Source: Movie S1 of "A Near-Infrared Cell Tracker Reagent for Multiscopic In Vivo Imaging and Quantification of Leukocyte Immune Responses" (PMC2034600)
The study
The authors test VivoTag 680 (VT680), a far-red dye that binds amines, as a label for following mouse leukocytes in living animals at several scales, from single cells under the microscope to the whole body. Their test case is tumour therapy with transferred T cells.

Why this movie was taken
It is part of the microscopy tests. CT44 tumour cells (a mouse colon carcinoma line carrying influenza hemagglutinin fused to EGFP) grow in a dorsal skin-fold chamber of a living mouse. Hemagglutinin-specific cytotoxic T cells, labelled with VT680, were injected into the blood. This is multiphoton imaging (820 nm excitation) of the tumour bulk on day 2 after transfer. Green: tumour cells (EGFP); red: VT680-labelled T cells; blue: collagen fibres (second harmonic signal). Single panel, volume-rendered. The methods give 11-section stacks every 30 s for 30 min, 40 µm deep and 208 µm wide; the file's frame count does not clearly match this. No clock or scale bar is visible.

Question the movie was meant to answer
Can VT680-labelled T cells be seen individually in the living tumour, and where are they and how do they behave relative to tumour cells and collagen?

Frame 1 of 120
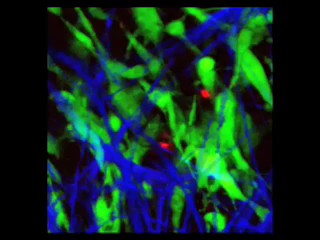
Two days after transfer, a few cytotoxic T cells have reached the bulk of this tumour, having left the blood and entered tissue made of carcinoma cells and host collagen. CT44 cells fill their cytoplasm with EGFP fused to hemagglutinin, the antigen these T cells recognise. Many are stretched into spindles with thin processes, often parallel to nearby collagen, while others are rounded or teardrop-shaped. Collagen, seen by its own second harmonic signal, forms thick bundles and finer strands that divide the tumour into cords and pockets.

A cytotoxic T cell normally crawls through such tissue, scanning surfaces with its receptor; on finding its peptide on MHC class I it slows, forms a synapse and delivers perforin and granzymes. Collagen can guide or obstruct that search.

VT680, bound to amines on T-cell proteins, picks out two bright, compact bodies, each roughly 8–10 µm if the field is 208 µm wide, as expected for lymphocytes. One sits at the narrow end of a teardrop-shaped tumour cell; the other lies in a tumour-cell-poor gap beside a collagen strand, with dimmer label nearby, perhaps a deeper cell. The rendering compresses depth, so apposition does not prove contact. Whether these cells are migrating or arrested on targets must come from later frames.

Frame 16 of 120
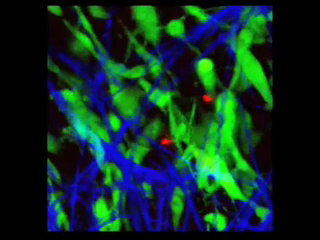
Both cytotoxic T cells stay local, shifting by less than a cell diameter. The one at the tip of the teardrop-shaped tumour cell edges about 4 µm further from that cell's rounded end but stays beside its tapered end. The T cell in the gap moves about 4 µm toward the dimmer label, most of it in the first half-minute, and that label is no longer separate by the end. The T cell now tapers to a point facing the neighbouring tumour-cell processes, perhaps an actin-driven protrusion.

Over the interval this is about 1 µm/min. In a mouse melanoma, transferred T cells averaged 1.4 µm/min in the tumour core and 4.3 µm/min in the collagen-rich periphery (PMC7387409), so such slowness is not unusual inside a tumour. Antigen-induced slowing or confinement by matrix could explain it. The dim label may have belonged to this cell or to another that left the imaged depth. Some tumour cells brighten while others fade, suggesting slight drift in depth, but the surrounding tissue moves less than half a micrometre sideways, so the T cells' shifts are probably their own.

The teardrop cell keeps its EGFP and shape, so no killing is visible.

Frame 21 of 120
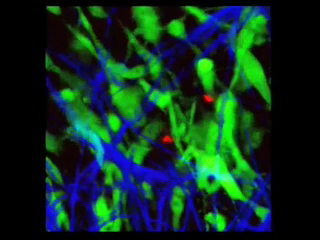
The cytotoxic T cell in the gap remodels its shape more than it travels. It keeps its pointed, sideways form at first, then becomes roughly triangular as its bright body shifts about 3 µm, mostly in the last step, away from the collagen strand below it. Neighbouring tumour-cell processes do not make the same jump, so part of this is probably the cell's own actin-driven protrusion and contraction. Faint VT680 signal on the side it moves toward may be a deeper part of this cell or a second T cell.

The other T cell elongates obliquely, one end near the teardrop cell's tapered tip and the other pointing toward the adjacent tumour cord. It may be probing a second surface while staying put; contact remains unproven.

Both therefore look motile but confined, which fits either antigen-induced slowing or physical restriction. The teardrop cell retains its EGFP and outline, with no sign of lysis, and scattered brightness changes elsewhere still suggest focal drift.

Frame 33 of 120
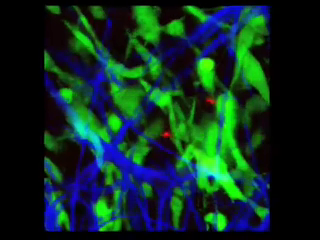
Both cytotoxic T cells keep crawling in short steps, and the one near the teardrop-shaped tumour cell is shifting toward a second possible target. It moves about 3 µm away from the teardrop cell's tapered tip, and its leading end now lies against the edge of the adjacent tumour cord while its body thins. This strengthens the earlier idea that it was probing that surface. A stable synapse usually holds a T cell compact on one target, so this looks more like scanning or a brief contact, though depth overlap could still mimic touch.

The T cell in the gap first sends a thin process toward the neighbouring tumour-cell processes, then withdraws it as its body moves about 4 µm further from the collagen strand, mostly late in the interval. This order suggests protrusion and then contraction.

Both VT680 bodies shrink, each losing about 40% of its signal over the same few minutes. Such a parallel loss points to a shared cause, either a shift in imaged depth or bleaching of the dye, more than to two cells crawling out of depth independently. A tumour cell beside the cord also changes outline, which supports a depth shift. The teardrop cell keeps its EGFP, so no killing is evident.

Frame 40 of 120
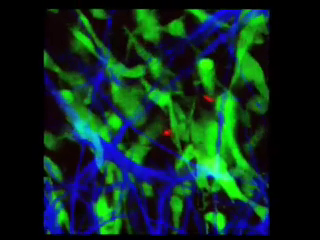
The cytotoxic T cell between the two tumour surfaces backs off from the cord instead of settling on it. Its body moves roughly 3 µm back toward the tapered tip of the teardrop-shaped cell, mostly early in the interval, then stays nearly still as a slim oblique rod. The short stay favours brief probing over a stable killing synapse, although the cell may never have touched the cord at all. The rod shape could reflect polarised crawling or squeezing through a narrow space.

The T cell in the gap draws its flattened outline into a more compact body and shifts about 2 µm toward the neighbouring tumour-cell processes, so its slow approach continues. Neither VT680 signal is lost, which weakens the earlier suggestion that both cells were leaving the imaged depth.

The large spindle cell nearby dims as a rounded EGFP-positive profile appears at its lower end. Other tumour cells change too, so a depth shift is likelier than lysis. The teardrop cell remains intact.

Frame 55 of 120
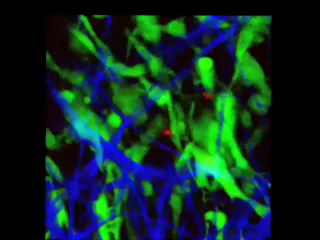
The cytotoxic T cell in the gap has stopped advancing and now lingers beside the long tumour-cell process, reshaping in place. Its bright body flattens and then gathers again, while fainter VT680 signal extends toward the process, perhaps a thin protrusion or a deeper part of the cell. Its slow approach therefore stalls within a few micrometres of a possible target. Antigen-triggered arrest is one explanation, but the process keeps its shape and EGFP, so the movie shows dwelling rather than killing.

The other T cell stays a slim oblique rod for most of the interval, then becomes shorter and more irregular at the end, about 2 µm nearer the teardrop cell's tapered tip. It remains on the teardrop side of the space, consistent with renewed probing.

A small round EGFP-positive body appears beside the collagen-lined tumour cord, far from either T cell. Several other tumour profiles sharpen or fade as the tissue drifts through the imaged volume, so this is probably newly sampled material rather than an apoptotic fragment.

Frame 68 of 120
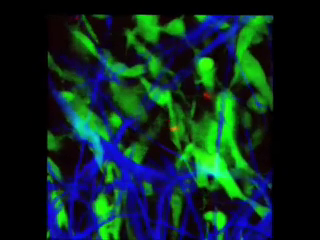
The cytotoxic T cell in the gap ends its stall and moves onto the long tumour-cell process. It first lingers at the gap's edge, then stretches into a short wedge whose leading end overlaps the process while its rear still lies in the gap. The rear then follows, and the compact body ends about 7 µm from its start, with its VT680 signal overlapping the process's EGFP. Nearly all of this advance falls in the last two minutes, at almost 4 µm/min. Front extension followed by rear retraction indicates active, polarised crawling. The earlier dwelling was therefore a pause, not lasting arrest. The cell may be scanning the process for antigen, but it could equally be passing above or below it; overlap alone does not show a synapse or dye transfer.

The other T cell stays by the teardrop cell's tip. A small VT680 signal appears right at the border of the imaged volume, possibly a third T cell entering view; this border is only the limit of imaging, not the tumour's edge. The small round EGFP body shrinks and fades as nearby profiles change, supporting depth drift.

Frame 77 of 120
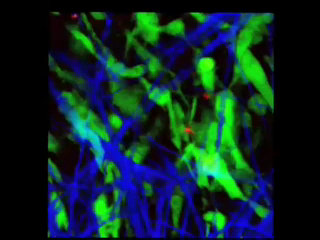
The cytotoxic T cell that had reached the long tumour-cell process crosses it and leaves on the far side, so this was transit rather than arrest. It travels about 13 µm in a nearly straight line, at 5–6 µm/min and somewhat faster than its approach. That matches the 5–6.5 µm/min medians of CD8 T cells in tumour islets of human ovarian and lung cancer slices (PMC4600956). Its VT680 signal overlaps the process's EGFP on the way, then separates cleanly and leaves no label behind, which argues against dye transfer. The process stays intact: the T cell either scanned it without stopping or passed above or below it. It finishes elongated, with an extension toward the tumour cord, probably its actin-rich front.

The other T cell stays at the teardrop cell's tip and shortens into a compact body, while its neighbour remains intact. The two cells therefore behave differently within the same tissue. The VT680 body at the border of the imaged volume brightens and persists, strengthening the case for a third T cell. Part of it is probably still cut off by that border, so its true shape and speed cannot yet be read.

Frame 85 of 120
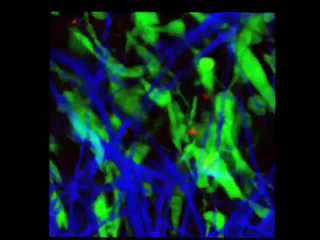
The cytotoxic T cell that crossed the long tumour-cell process slows between it and the tumour cord. It first stretches toward the cord, then its rear gathers in and it becomes a compact oval, having advanced about 4 µm, roughly 2 µm/min. Most of that comes early, so its fast run looks like one burst in a stop-and-go search. It now overlaps dim EGFP, probably a deeper tumour cell. Slowing there could mean antigen sensing or a tight space, but the pause is too short to call arrest.

The VT680 body at the border of the imaged volume moves about 5 µm inward, mostly in one half-minute step, and now lies clear of the border near the end of a spindle-shaped tumour cell that barely shifts. This independent motion makes a third migrating T cell likely.

The T cell by the teardrop cell's tip stays put and dims while the teardrop cell remains intact. A collagen strand emerging along the cord suggests depth drift, which could explain the dimming; bleaching of the dye could add to it.

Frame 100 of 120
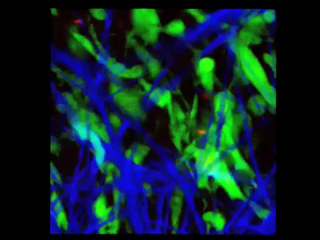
The T cell between the long tumour-cell process and the tumour cord takes another burst toward the cord, which supports stop-and-go searching. After barely moving for a minute, its whole body shifts about 5 µm between two successive stacks, front and rear together, which at 30 s per stack is about 10–11 µm/min. This is its fastest step so far, and the cell does not lengthen during it. It then creeps only about 2 µm over the next five minutes while its profile shrinks to a thin sliver near the cord's edge, still overlapping dim EGFP. The braking may reflect antigen sensing or a tight passage. The smaller VT680 profile could be squeezing or a move out of depth, and neither shows a synapse.

The third T cell almost fades from view for one stack, then brightens again and roughly doubles in length to about 13 µm. Its body shifts about 3 µm gradually, passing beside the spindle-shaped tumour cell's tip without engaging it. The fading and return could be a brief dip in depth.

The T cell at the teardrop cell's tip stays put and dim. Nearby tumour cells keep their EGFP. A large rounded tumour cell brightens while a small neighbour fades, consistent with continuing depth drift rather than killing.

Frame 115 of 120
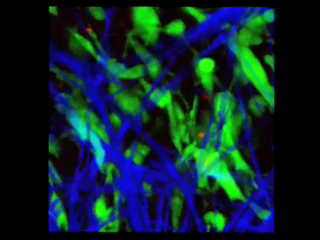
The third T cell makes the longest advance of this interval, confirming it as an actively migrating cell. It travels about 13 µm past the tip of the spindle-shaped tumour cell to a thin neighbouring tumour-cell process, averaging 3–4 µm/min if the movie spans 30 min. Fast at first, it slows as it stretches into a thin, bent form reaching that process, then gathers into a compact body at its tip. This probably reflects a front extending around an obstacle and a contractile rear catching up, but contact remains unproven.

The T cell by the tumour cord changes from a sliver to a compact body while shifting only about 3 µm. Its VT680 signal persists, favouring squeezing or elongation over departure from the imaged depth. The rounded pause could be antigen-induced slowing, but no lysis follows. The teardrop cell's T cell stays put.

Far from any visible T cell, a blocky EGFP-positive body resolves into separate lobes. Depth drift could reveal neighbouring cells; fragmentation is possible, but T-cell killing is unsupported.

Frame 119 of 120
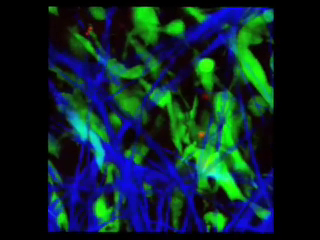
The third T cell, after gathering into a compact body about 5–6 µm across at the thin tumour-cell process, stretches out again in the last step. Its VT680 signal becomes a continuous rod about 10 µm long, with a brighter region toward each end, lying across the tip of that process. The label stays in one piece and its total does not fall, so this is probably renewed extension by a living, polarised cell rather than fragmentation of a dying one. Because it happens in the last stack, whether the cell then moves off cannot be seen, and contact with the process remains unproven.

The T cell by the tumour cord stays compact and shifts less than 1 µm, so its pause continues. The one at the teardrop cell's tip also stays put, drawing in its short tail to become rounder. Prolonged dwelling fits antigen engagement or confinement, yet the teardrop cell keeps its shape and EGFP to the end. The movie therefore shows individual T cells migrating and pausing among tumour cells and collagen, but no clear killing.

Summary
HA-specific cytotoxic T cells that have entered this tumour crawl through CT44 cells and host collagen, probably searching for their antigen. Three VT680-labelled cells behaved differently. The 120 frames hold 60 distinct images, each shown twice; at one stack per 30 s this gives the stated 30 min.

The T cell in the gap mostly reshaped and crept away from a collagen strand until about frame 59 (14–15 min). It then moved onto a long tumour-cell process (frame 68, 17 min), crossed it at 5–6 µm/min (by frame 77, 19 min), made a 5 µm step toward the tumour cord in a single half-minute (frame 89, 22 min) and lingered there to the end. Its net travel was roughly 35 µm.

A second T cell stayed near the teardrop-shaped tumour cell throughout, shifting about 8 µm toward the adjacent cord by frame 33 (8 min) and then returning. A third came into view at the border of the imaged volume around frame 67 and migrated inward, fastest around frames 103–107, ending at the tip of a thin tumour-cell process.

The tissue stayed almost still sideways but drifted in depth: a spindle-shaped tumour cell dimmed by about 40% until frame 45 and then recovered fully, so such tumour-cell changes are not lysis. The teardrop cell kept over 90% of its EGFP in its rounded end, and its shape. VT680 signal fell to about a quarter in the second T cell and about 40% in the gap cell, probably through bleaching and depth together. No killing was evident.

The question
Largely yes. VT680-labelled T cells can be seen individually: two compact bodies stand apart from EGFP and collagen at frame 1, and a third is distinct at frame 85. They lie in gaps and at tumour-cell edges, between collagen strands. Their behaviour is also resolved: the gap cell migrates (frames 1, 68, 89), while the teardrop-tip cell stays local (frames 1, 33, 119).

Contact with tumour cells is not resolved, because the rendering compresses depth and EGFP overlap (frame 68) does not prove touching. Antigen recognition and killing are not shown. The authors' day 4 movie makes a useful contrast: there, T cells press on one ragged tumour cell surrounded by detached EGFP pieces. With only three cells, this movie cannot establish typical behaviour.

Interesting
1. The gap cell switched from slow reshaping to a fast run, then paused again (frames 59–119). This could reflect brief antigen sensing or physical confinement. The stop-and-go pattern is fairly certain, its cause is not. Calcium reporters, with HA-negative tumours as controls, would separate the two.

2. The second T cell left the teardrop cell's tip and returned, then dwelt there without visible target loss (frames 33–119). Weak antigen engagement, slow killing, T-cell dysfunction or trapping could explain this. In mouse melanoma, over 95% of such contacts were short and nonlethal, and death usually followed several T-cell contacts (PMC8410835), so survival over 30 min does not rule out sublethal attack. The dwelling is clear, but engagement is speculative. Optical sections, a caspase reporter in the tumour cells and longer imaging would test it.

3. No T cell visibly tracked along a thick collagen bundle, and the gap cell moved away from its nearest strand and across a tumour-cell process. In human ovarian tumour slices, fast T cells often follow collagen fibres, while T cells within tumour islets can be faster still than those in stroma (PMC4600956). Tumour-cell surfaces or the spaces beside them may guide movement here. Confidence is low with three cells and compressed depth. Three-dimensional tracking of many cells relative to collagen orientation, with and without collagenase, would test it.

